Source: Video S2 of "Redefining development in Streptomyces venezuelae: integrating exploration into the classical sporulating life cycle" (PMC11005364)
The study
The authors grow Streptomyces, filamentous soil bacteria, on agar media of different composition and compare how colonies of wild-type and mutant strains grow. Two growth modes had been described before: a classical life cycle (vegetative mycelium, then aerial hyphae, then spores) and 'exploration', a rapid spreading across a solid surface.

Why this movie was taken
To follow a second model species, wild-type Streptomyces lividans, over time on two media. Left: MYM agar (malt extract, yeast extract, maltose), a classical sporulation medium. Right: MYMG, the same medium plus 2% glycerol. For these time-lapses 10 µl of overnight culture was spotted on the agar and the plates were imaged on a flatbed photo scanner at 30 °C. Whole plates are seen, with no fluorescent marker or stain. One image per hour for 410 h; the printed clock starts at Hour 001. No scale bar; the methods give a 10 cm dish for size measurements. The side scanned is not stated.

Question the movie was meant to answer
How do the size, outline and surface of the colony change over time on each medium, and do the two plates differ?

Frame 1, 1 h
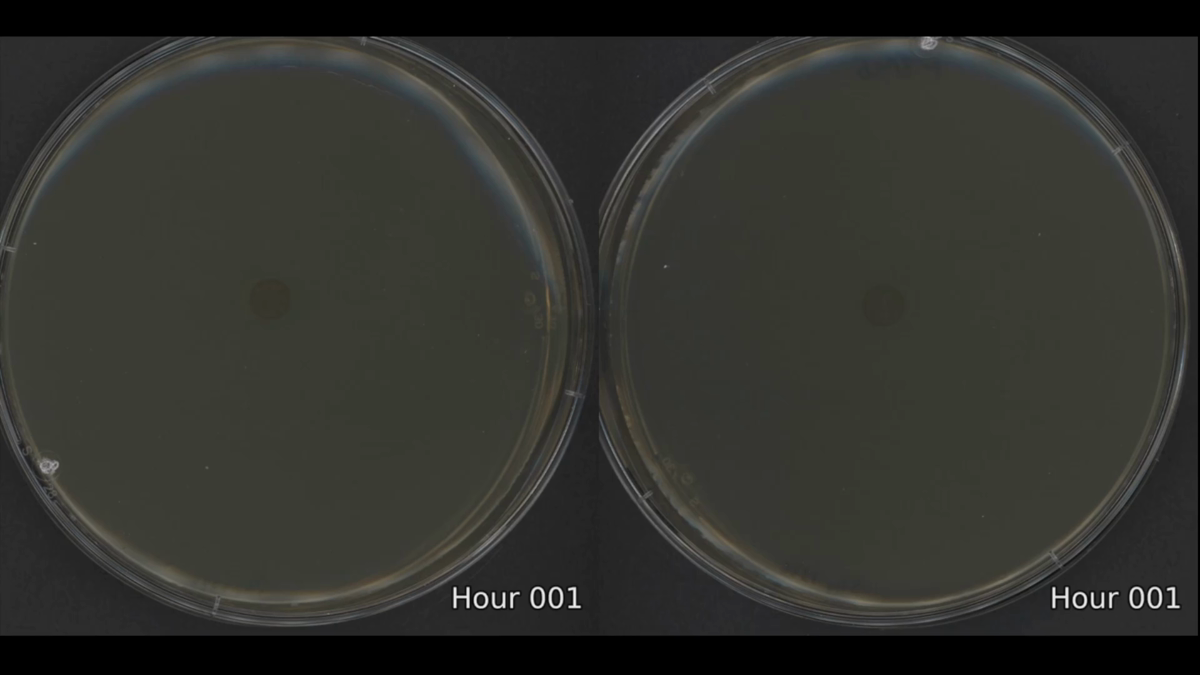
Each plate carries one founding population of Streptomyces lividans, a bacterium that grows as branching filaments. Its hyphae elongate at their tips, where DivIVA-directed wall synthesis takes place, and they branch and cross-septate only sparsely, so a colony widens as tips at its margin push outward while branching fills in behind. In the classical cycle of Streptomyces, this vegetative mycelium feeds on and into the agar. Later it raises aerial hyphae, coated with hydrophobic chaplins and rodlins, which divide into chains of spores. Exploration, described in other Streptomyces, instead sends non-sporulating growth quickly across the surface. The experiment asks whether adding 2% glycerol, a carbon source that may also alter osmotic conditions and surface wetting, changes which programme the colony follows and how far it spreads.

At hour 1 both populations are still just inoculum: a faint, smooth disc near the middle of each dish, less than a tenth of its width, marks where the 10 µl drop of overnight culture settled. Neither has a raised, pale or wrinkled surface, so no aerial growth is visible, and the disc's round edge was set by the drop rather than by growth. The cells are probably adjusting to a solid surface, and single hyphae are far too small to resolve here. The two plates start essentially alike.

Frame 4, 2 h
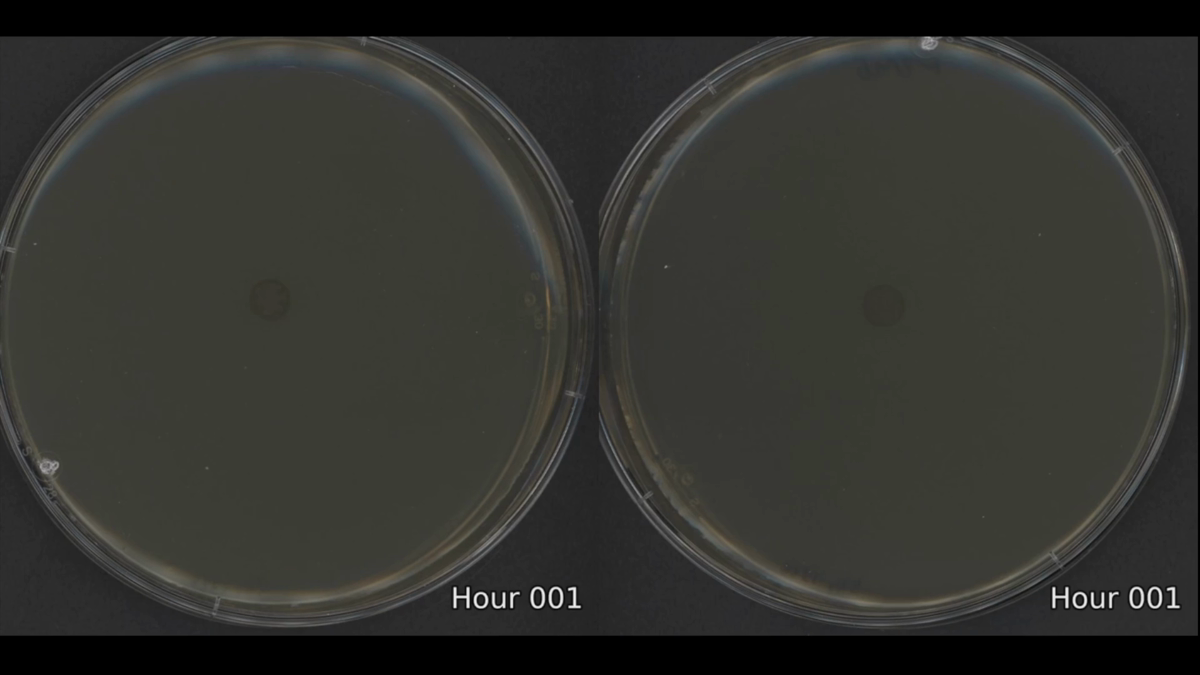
Neither population of Streptomyces lividans has visibly grown: both discs keep the width and round outline left by the drop, with no new margin and no raised or pale surface. Only about an hour separates these images, which is too short to show in the printed clock, still at Hour 001, so no growth rate can be drawn from them. The slightly clearer rim and patchier centre of the MYM disc are too faint to separate from image compression; if real, they would fit uneven settling of mycelium as the drop soaked in, rather than development.

An hour of tip extension at 0.13 µm per minute, a rate given for other Streptomyces (PMC5207766), would add only about 8 µm to the margin, well below what a whole-plate scan can show. The cells are probably still adjusting to the agar, and glycerol has had no visible effect yet.

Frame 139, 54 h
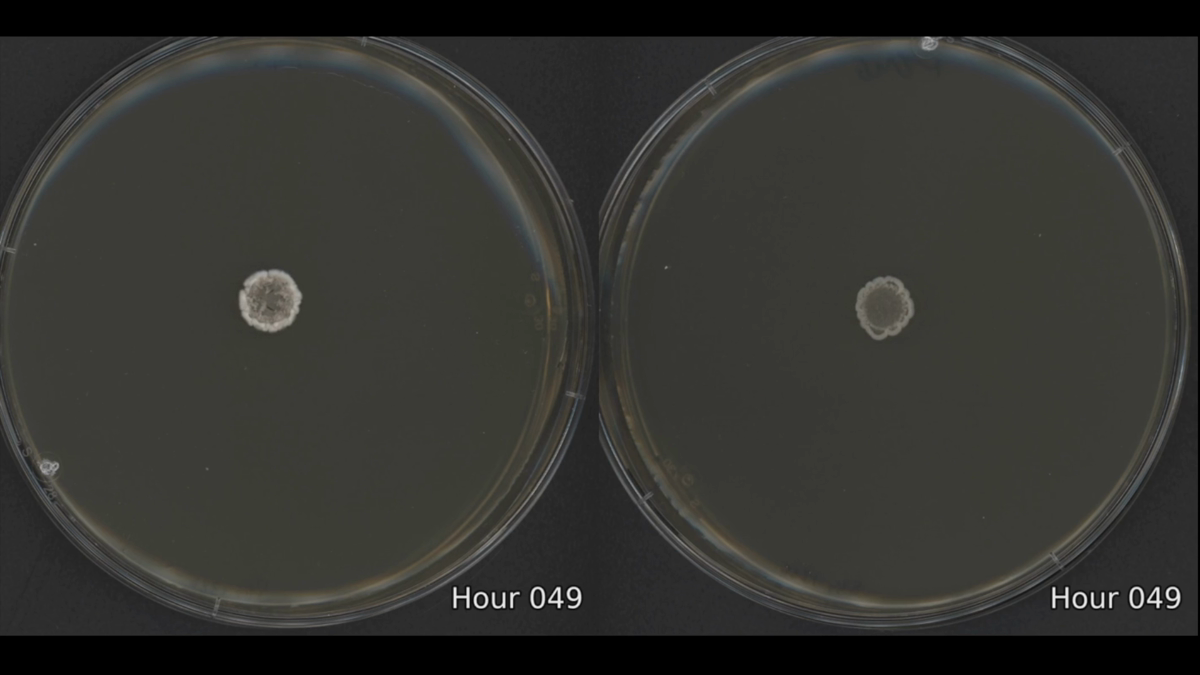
Both populations have established themselves and begun to spread as mycelium, and the MYM colony appears to be entering aerial growth well ahead of the one on glycerol. A thin rim outlines both discs just outside the old drop edge by about Hour 013. On MYM a pale, toothed ring joined it near that edge by about Hour 025, then brightened into a thick, notched white rim around a mottled centre. Aerial hyphae, which trap air and scatter light, probably make it white, though dense wrinkled mycelium could contribute, and spores cannot be resolved.

The MYMG colony kept a thin, faint rim until about Hour 037, then pushed out scalloped lobes around a smooth, darker centre. Glycerol, as extra carbon or an osmotic load, may be delaying differentiation. Yet both colonies are only about 1.5 times their starting width: margins advanced roughly 30-35 µm per hour on either medium (10 cm dish assumed), about a third of the 90 µm per hour reported for exploring *S. venezuelae* (PMC5207766). Neither shows rapid exploration so far.

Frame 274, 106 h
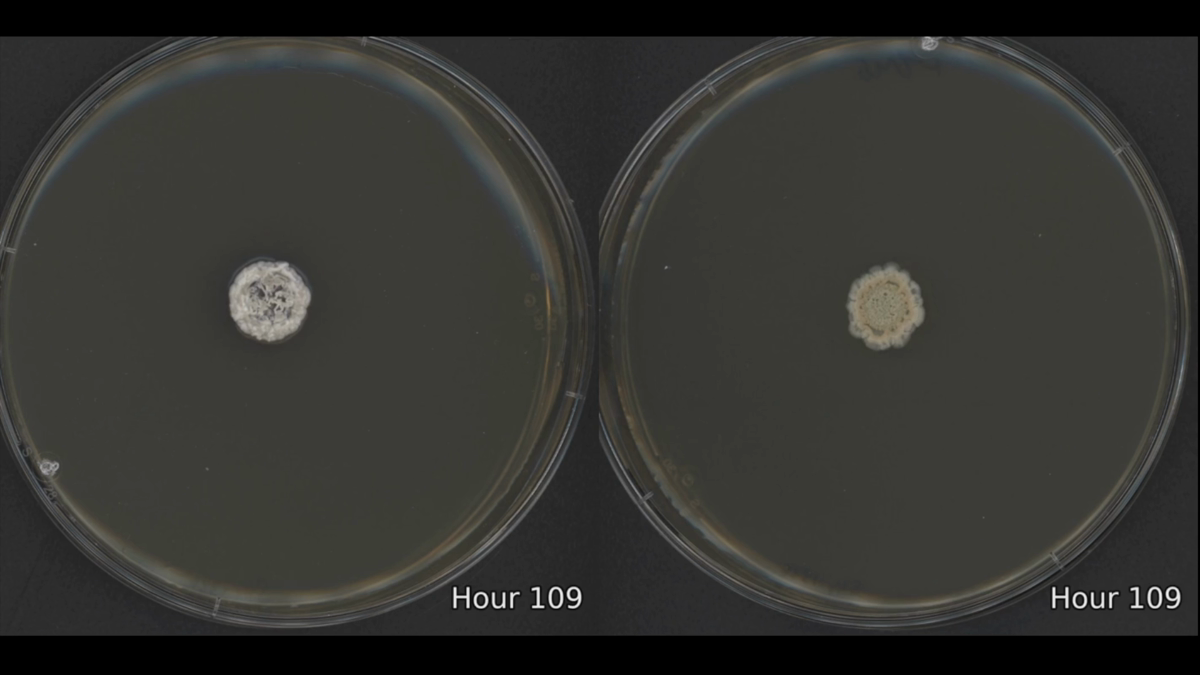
Both colonies keep widening at a similar, modest pace while their surfaces mature differently: the MYM colony is extending its probable aerial layer inward, while the glycerol colony thickens without becoming white. Each is now roughly twice the width of the original drop, and both margins advanced at about 32 µm per hour, assuming a 10 cm dish. That is well below reported exploration, but about four times a published tip-extension rate of 8 µm per hour (PMC5207766). Tips may therefore grow faster here, or the mycelium behind may push the margin outward.

On MYM, white growth reached in from the rim by about Hour 073, then coarsened around dark central patches, which may be bare mycelium, folds or moisture. A thin dark, bluish edge appeared from about Hour 085; it could be submerged hyphae, secreted pigment or a shadow.

On MYMG, the dark centre turned opaque, tan and finely pitted between Hours 061 and 085, inside an amber ring and lobed margin. Mycelium is probably getting denser there, perhaps with pigment, which supports glycerol delaying or reducing aerial growth. The lobes suggest locally uneven expansion.

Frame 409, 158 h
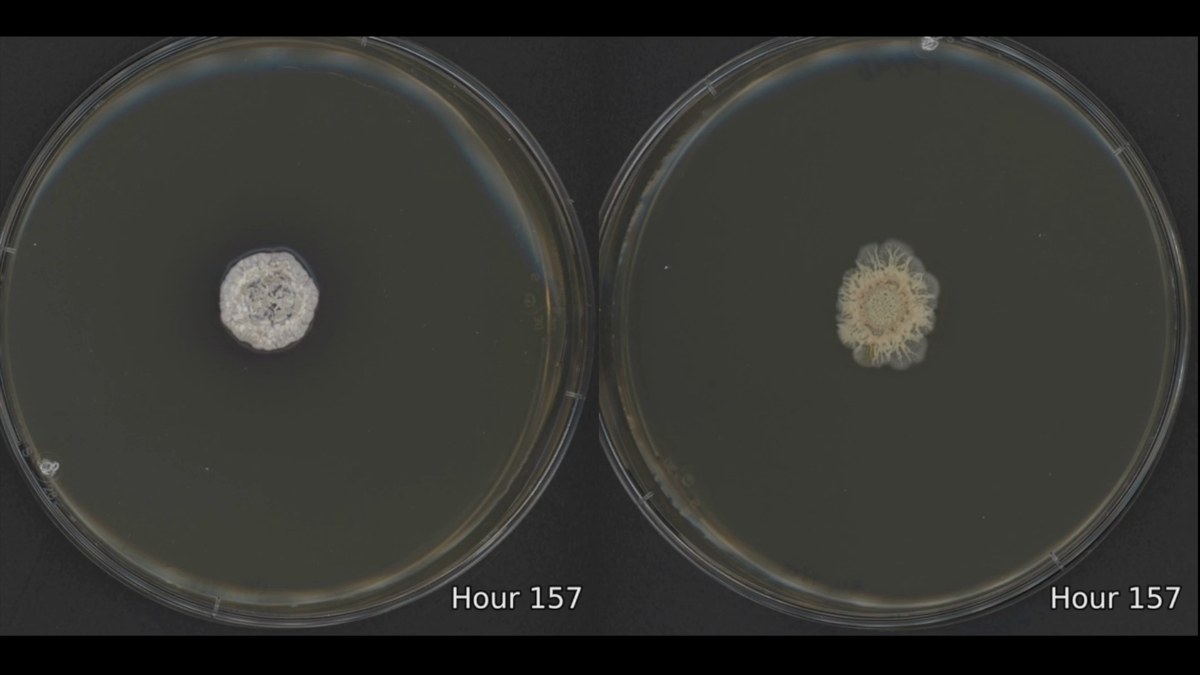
The glycerol colony has begun to spread faster and now overtakes the MYM colony, still without whitening. Assuming a 10 cm dish, its margin advanced about 30 µm per hour on the slowest side and 75 on the fastest, against about 28 on MYM. Thin, translucent lobes lead, and branching, opaque ridges lengthen outward behind them from about Hour 133. A sparse surface mycelium probably spreads first, then thickens or buckles into ridges that may channel fluid. Exploration-like growth is now plausible: the fastest lobes approach the 90 µm per hour reported for exploring *S. venezuelae*, although *S. lividans* did not explore beside yeast, the trigger used in that work (PMC5207766). Wetter-surface expansion could look similar.

A small amber patch appears near the front by about Hour 145 and deepens, so one part of the mycelium now differs in pigment from its neighbours.

On MYM, the white layer keeps expanding in a near-round outline and dulls slightly, perhaps as spores mature. A dark bluish-purple halo spreads into the agar beyond the margin, favouring a secreted pigment over shadow for the earlier dark edge. Actinorhodin is a candidate: *S. lividans* has the genetic capability, though the wild type made none in phosphate-controlled cultures (PMC8981147).

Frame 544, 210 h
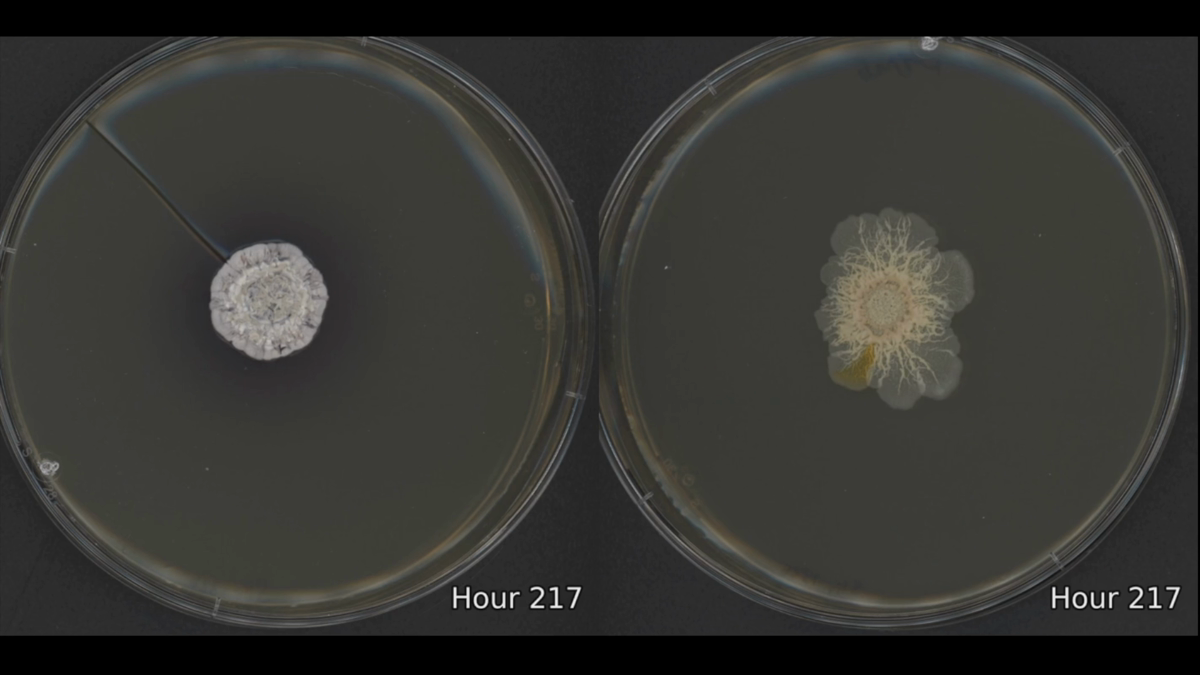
On glycerol, *S. lividans* is now clearly spreading faster than on MYM. Taking the dish as 10 cm, its margin advanced about 90 µm per hour on average, with 35-70 on the crowded side and up to about 140 in the leading lobes, against a nearly uniform 24 on MYM. The fastest lobes now exceed the 90 µm per hour reported for exploring *S. venezuelae* (PMC5207766), which strengthens the case for exploration-like growth without proving it. Thin, translucent lobes lead, while branching ridges lengthen behind them and the pitted centre barely changes, so expansion comes from the margin. The ridges may form where mycelium thickens or buckles.

The amber patch widens outward into a wedge with few ridges, and its tip advances about as fast as the colony average. Its straight radial boundary suggests a variant lineage carried along by the front; chromosome-end deletions arise in *Streptomyces coelicolor* colonies (PMC9046218), but a local pigment switch remains possible.

On MYM, the colony adds a greyer, radially streaked outer zone, and the pigment halo persists. From Hour 169, a crack runs outward from its margin, nears the dish edge by Hour 193 and then widens. Drying agar under tension, perhaps from colony adhesion or contraction, probably tore.

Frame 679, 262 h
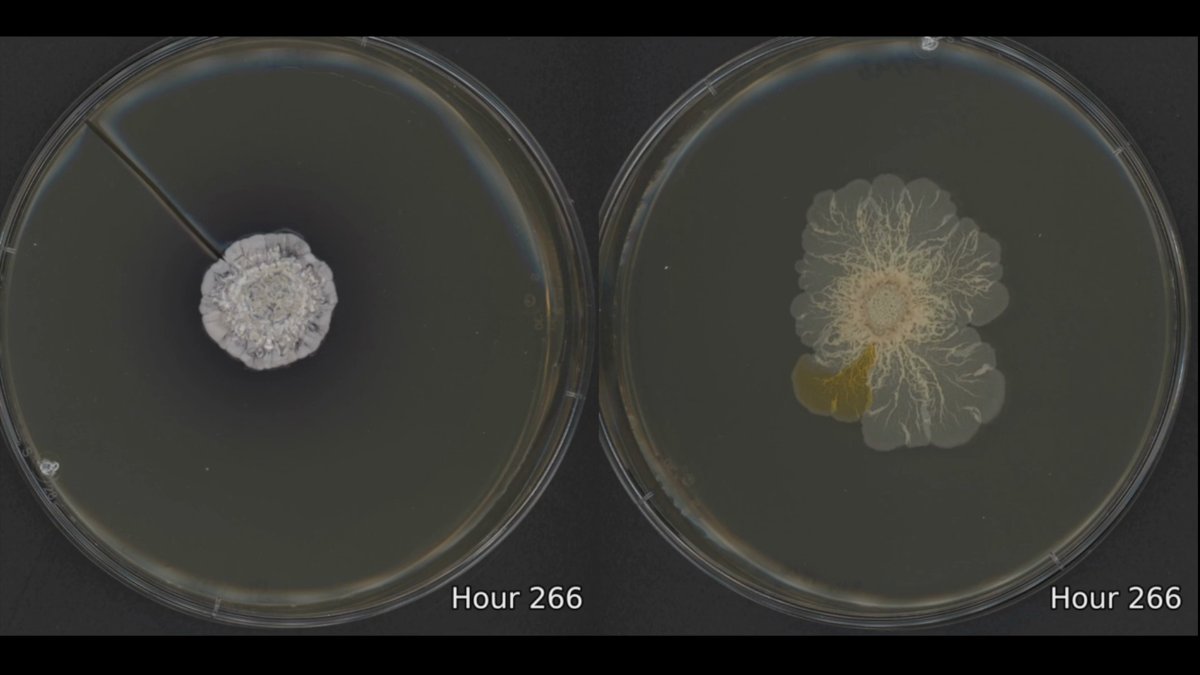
On glycerol, *S. lividans* spreads faster than in any earlier interval, but the acceleration levels off: taking the dish as 10 cm, the margin averaged about 117 µm per hour from roughly Hour 217 to Hour 266, with 70-90 on the crowded side and about 165 in the fastest lobes. This further favours exploration-like growth. MYM still widens at about 29. Neighbouring lobes meet and partly fill the clefts between them, while the pitted centre stays the same size, so new mycelium is still added at the periphery.

Short ridges now appear well out in the translucent lobes, some apparently unconnected to the central network. That favours local thickening or compressive buckling of the mycelial sheet over ridges that only grow outward from the centre.

The amber sector keeps pace with the colony average, at about 125 µm per hour, and keeps a sharp edge with little visible pigment leaking across. An inherited variant without an obvious spreading cost remains likely, though untested; the large chromosome-end deletions studied in *S. coelicolor* carry heavy fitness costs (PMC9046218). The sector now carries fine amber ridges, so its earlier scarcity of ridges was not lasting.

On MYM, the pale, probably aerial layer expands with a more scalloped rim, including a bulge near the crack, and the pigment halo persists.

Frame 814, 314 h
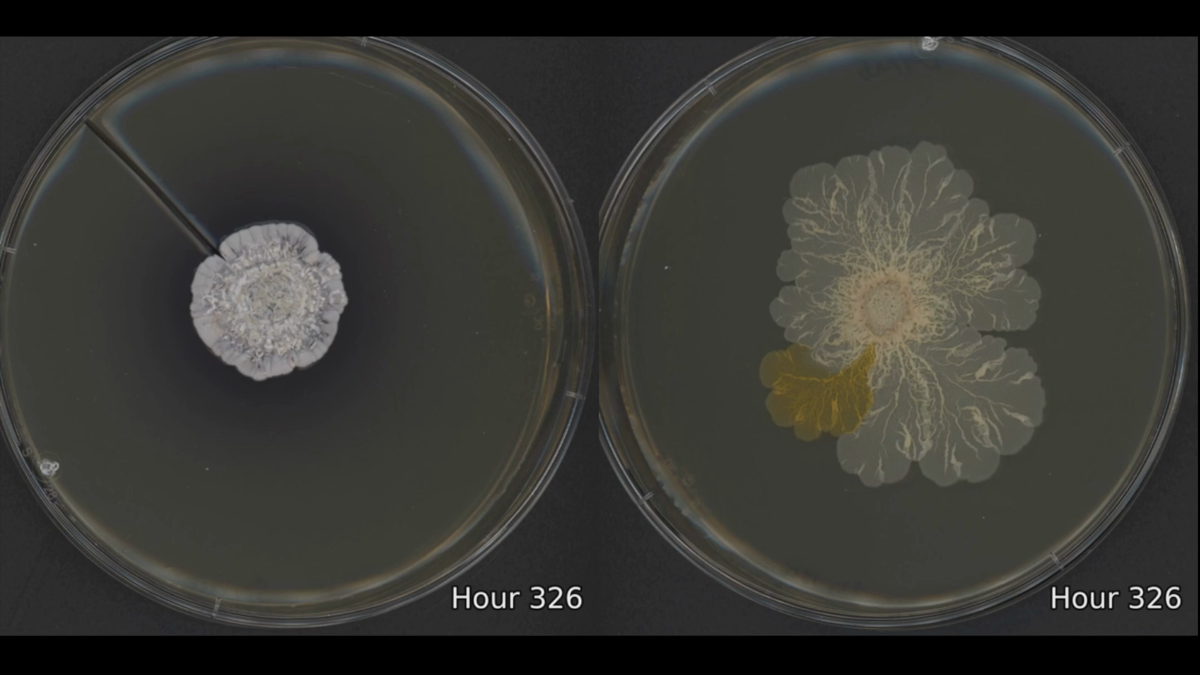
On glycerol, *S. lividans* keeps spreading from its margin but has begun to slow. The average advance fell from about 117 to about 99 µm per hour (10 cm dish assumed), with 130 or more in the leading lobes and about 40-75 in the crowded lobes next to the amber sector. MYM continues at about 29, as before, so the slowing is confined to the glycerol plate. A more than threefold difference in rate still favours exploration-like growth.

Prominent ridges stay in place while new ones appear farther out as the rim moves on. This suggests that the front lays down fresh mycelium, which later thickens or buckles, rather than the whole sheet sliding outward. Several clefts persist between lobes, perhaps where nutrients or moisture are depleted, or where inhibitors collect.

The amber sector splits into smaller lobes and gains ridges, yet keeps its pigment, its sharp boundary and the average pace, consistent with a heritable variant.

On MYM, the pale, probably aerial zone widens slowly and remains notched where it meets the crack, which probably interrupts its substrate.

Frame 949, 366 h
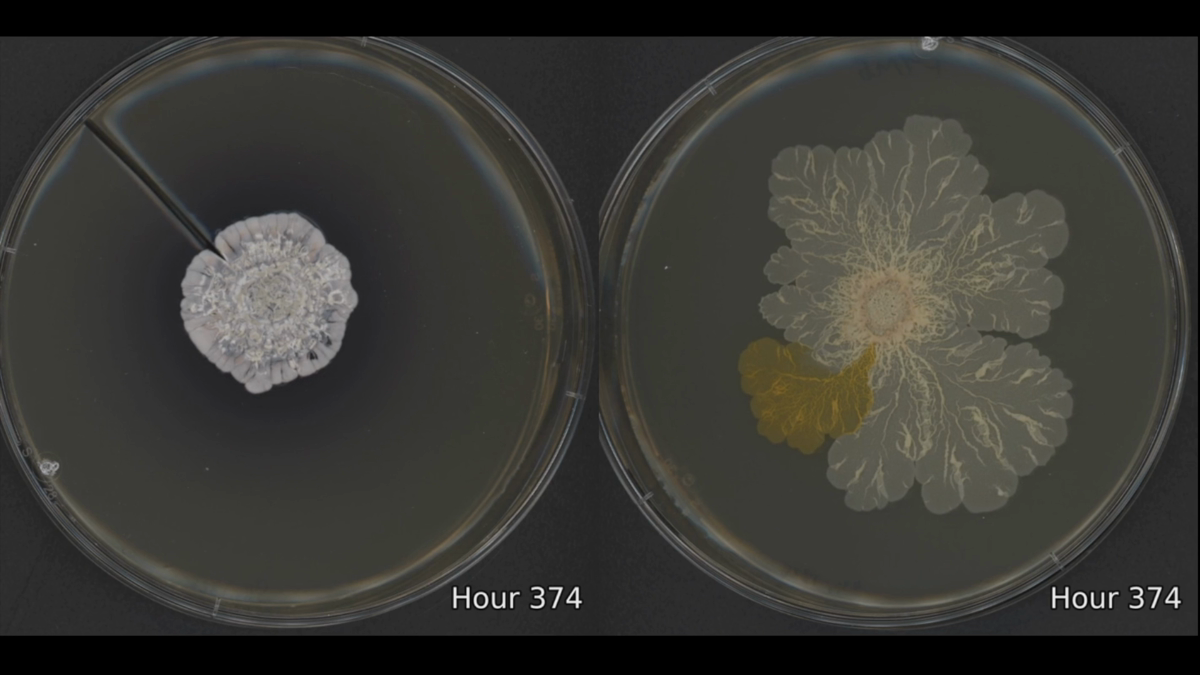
On glycerol, *S. lividans* keeps spreading but slows further and more unevenly. Taking the dish as 10 cm, its margin advanced about 70 µm per hour on average, down from about 99: the leading lobes still managed about 90-110, while the crowded small lobes beside the amber sector managed only about 30-40. Isolated lobes probably reach fresh agar, whereas crowded ones may share depleted nutrients or inhibitors. Older ridges stay in place as new ones form farther out, and the surface still does not whiten.

The amber sector advanced about 66 µm per hour, slowing in step with the rest of the colony, so a variant there still shows no clear spreading cost.

On MYM, the colony kept its pace of about 29 µm per hour, so the gap between media narrows because the glycerol colony slows. The crack's notch stays fixed while its flanks advance, so mycelium apparently does not bridge the gap. White arcs and a small ring sharpened by Hour 338 and persist, perhaps renewed aerial growth on older mycelium. Small dark spots near the crack faded, while others appeared across the colony; exuded droplets or collapsed aerial patches could explain them.

